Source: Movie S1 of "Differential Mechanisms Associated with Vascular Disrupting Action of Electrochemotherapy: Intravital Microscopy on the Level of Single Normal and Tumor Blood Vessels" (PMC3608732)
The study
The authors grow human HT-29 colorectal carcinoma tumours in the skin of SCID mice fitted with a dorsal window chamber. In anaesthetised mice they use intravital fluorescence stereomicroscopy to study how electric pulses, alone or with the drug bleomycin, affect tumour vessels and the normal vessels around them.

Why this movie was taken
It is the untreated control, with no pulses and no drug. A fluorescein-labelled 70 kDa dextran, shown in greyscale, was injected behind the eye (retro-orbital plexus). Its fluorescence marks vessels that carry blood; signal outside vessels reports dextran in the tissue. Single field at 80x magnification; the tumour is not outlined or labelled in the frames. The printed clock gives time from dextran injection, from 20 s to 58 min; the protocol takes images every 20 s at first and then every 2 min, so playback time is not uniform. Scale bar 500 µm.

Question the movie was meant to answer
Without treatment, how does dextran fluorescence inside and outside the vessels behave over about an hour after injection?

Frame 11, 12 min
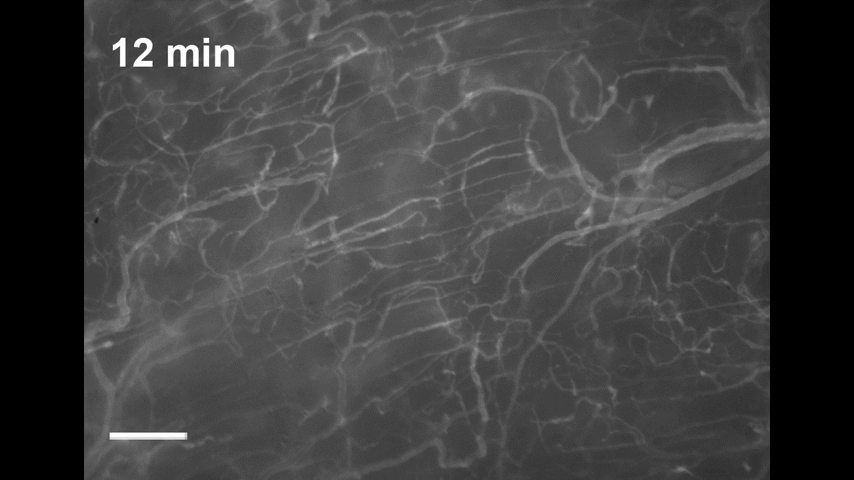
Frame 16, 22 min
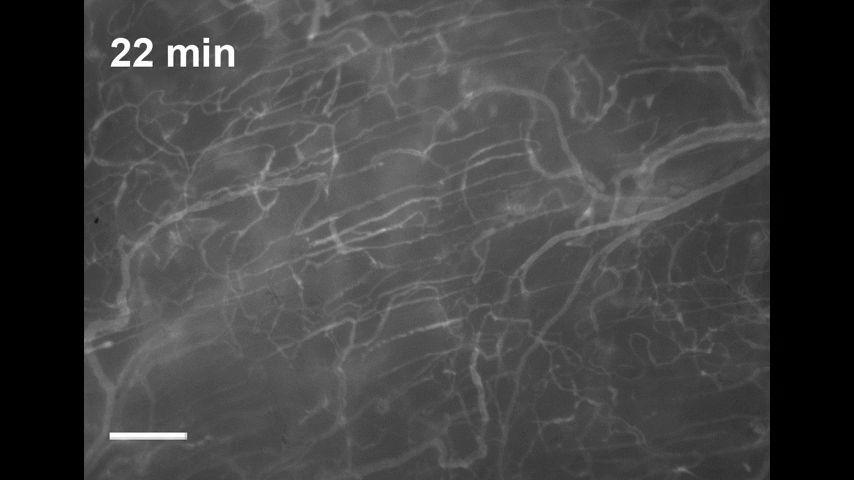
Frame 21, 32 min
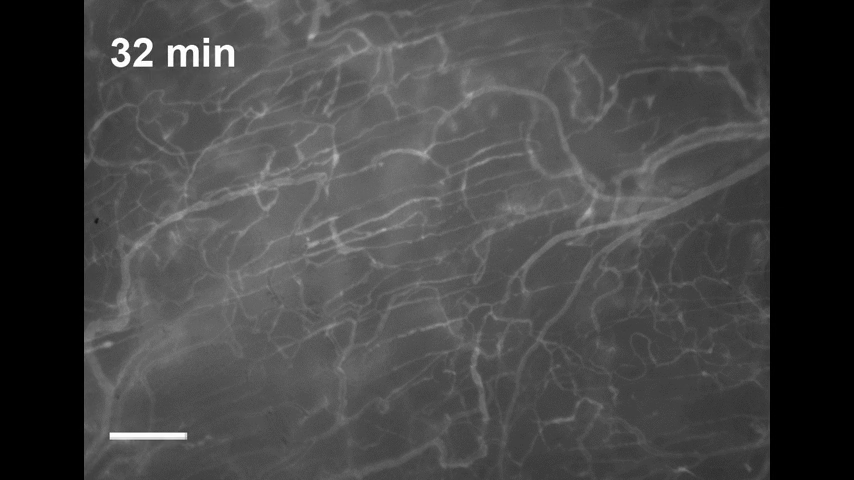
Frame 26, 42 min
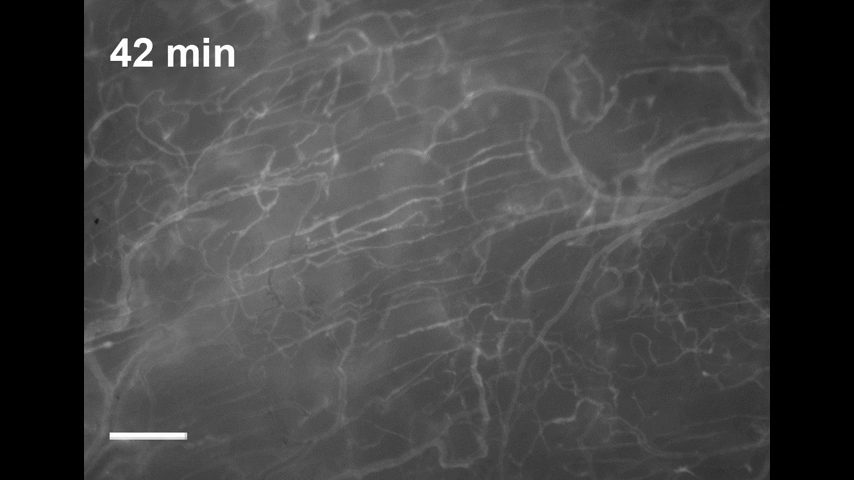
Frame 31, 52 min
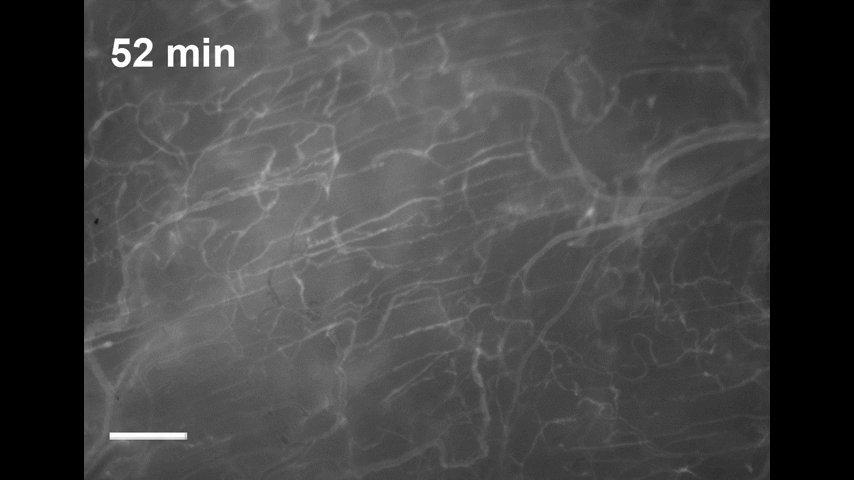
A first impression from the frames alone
A thin vessel reverses from slightly bright to a dark thread and stays dark for over half an hour. Seen: this thread is faintly brighter than its surroundings at first, is dark by about 22 min, and is clearest around 38-52 min, while bright capillaries lie close by. Notes: the surrounding tissue brightens while the vessel hardly changes. Known: red cells exclude dextran, and haemoglobin absorbs light at fluorescein wavelengths. Inference: the lumen may be packed with red cells or nearly plasma-free (a stalled or plasma-skimmed segment) in front of dextran-bearing tissue. If so, it marks local haemoconcentration next to leaky vessels and shows that absence of label need not mean absence of a vessel. It could also be an unperfused vessel or a pigmented or absorbing fibre.

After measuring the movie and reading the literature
One untreated tumour vessel turns bright to dark
In one untreated tumour, one small vessel that first glows faintly with injected dye becomes a dark line from about 22 minutes to the end of the hour, probably because its red blood cells shade dye that has leaked into the tissue; whether its blood also stopped moving was not tested.

Untested first: nothing here shows red cells or blood movement, so the cause of the dark line and the state of flow are inferred.

What is seen: in 1 untreated tumour, 1 thin winding vessel is faintly brighter than its surroundings in the first minutes, equal to them by 6-20 min, and dark in 19 of 19 frames from 22 to 58 min. Upper part about +7% to -10%; lower part +4% to -7%. The image is stable and unsaturated, and neighbouring capillaries stay bright and sharp. The reversal is unusual: 0 of 221 other early-bright vessel pieces end darker than -2%, though that tracing favours strongly bright vessels and missed the thread itself. Two corrections: the lumen does brighten (+27%, tissue +40%), and it is faintly bright only in the first 2-4 min, not at 12 min.

What it probably is: early label on the same path and continuity with other vessels argue against a nerve, fibre or debris. A blood-filled vessel with weak plasma label, in front of leaked dextran, would do this, since red cells carry no dextran and absorb its light. In the drug-and-pulse movie S2, bright vessels fall from +15% to -26%, and dark vessels appear in S3 and S4. In Fig 7B treated normal vessels turn dark although the text says their flow is returning.

What speaks against it: if shading by blood were enough, more vessels should reverse. This one must differ in plasma label, red-cell content or tissue behind it. The other control, S5, gives no secure repeat: a large vessel's dark core may be a gap between two vessels, already hinted at 1 min.

Did flow stop? The change is clearest at 20-22 min, when regional tissue brightens and a nearby capillary refills. But the thread's step and its fall below its earlier relation to tissue are not exceptional (20th and 59th of 221 for the upper part, 44th and 132nd for the lower). So stall is possible, not supported specifically. Overlap of a fading vessel with an always-dark one also remains; twigs joined to the thread are dark from the first frame.

The source paper does not describe it: Figs 1-5 and 7 opened, Fig 6 by caption only. Red-cell absorption, dark gaps in labelled plasma and fluctuating red-cell flux are known. What is left is one small case: fading or inversion of dextran contrast can occur without treatment, so it is not by itself proof of lost perfusion.

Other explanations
1. Stalled or plasma-poor, red-cell-packed segment (first reader's reading): about 30%, overlapping with the best explanation. For: rarity of the reversal (0 of 221); nearby capillaries switch on and off. Against: label-loss test not specific (ranks 59 and 132 of 221); the lower segment only 1-4 counts below prediction while a bright control capillary is 1-6 below.
2. Pigment, nerve or fibre: about 7% for the thread, which is bright early on the same path. Open for the twigs, dark from frame 1 (also old bleeding or unperfused sprouts).
3. Surface debris: about 2%; does not explain early brightness.
4. Focus shift or haze alone: about 8%. For: field-wide contrast decline. Against: haze moves contrast toward zero, not below; 0 of 221 other pieces reversed.
5. Two overlapping vessels, one losing label and one always dark: about 15%. For: paired-rail profile of the upper part at 8-20 min and always-dark twigs joined to the thread. Not excluded.

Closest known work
Nearest: PMC8426228 (opened by keyword): tumour window chambers under green transmitted light, vessels dark because red cells absorb. Same optical cause; different illumination, no change from bright to dark.
PMC3608732 (source, opened): dark vessels visible after treatment; control reversal not described.
PMC3996193 (opened by keyword): suspected erythrocyte thrombi as unmoving dark gaps in 70 kDa dextran in rat brain, with poor agreement with histology: a warning against reading a shadow as a plug.
PMC7793090 (opened by keyword): review; red-cell flux in window-chamber tumours varies 2-3 times per hour, total stasis under 5%. Flow switching is ordinary, lasting stall unlikely a priori.
PMC3464392 (opened by keyword): stacked erythrocytes in pulsed skin on histology.
Left as new: only that one weakly labelled vessel in one untreated tumour inverts within an hour. Ten searches at title and abstract level found no report of it; coverage is open-access only.

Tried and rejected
Surface speck as a focus ruler: coordinates fell in the black margin, unused. Automatic search for dark ridges: mostly outlined gaps and missed the thread, not evidence. Departure from the pre-step relation as proof of label loss: ranks 59 and 132 of 221, rejected. S5 dark core as proof that a flowing vessel inverts: rails present at 1 min and vessel moves, downgraded. Drift, repeats, saturation, simple defocus: rejected.

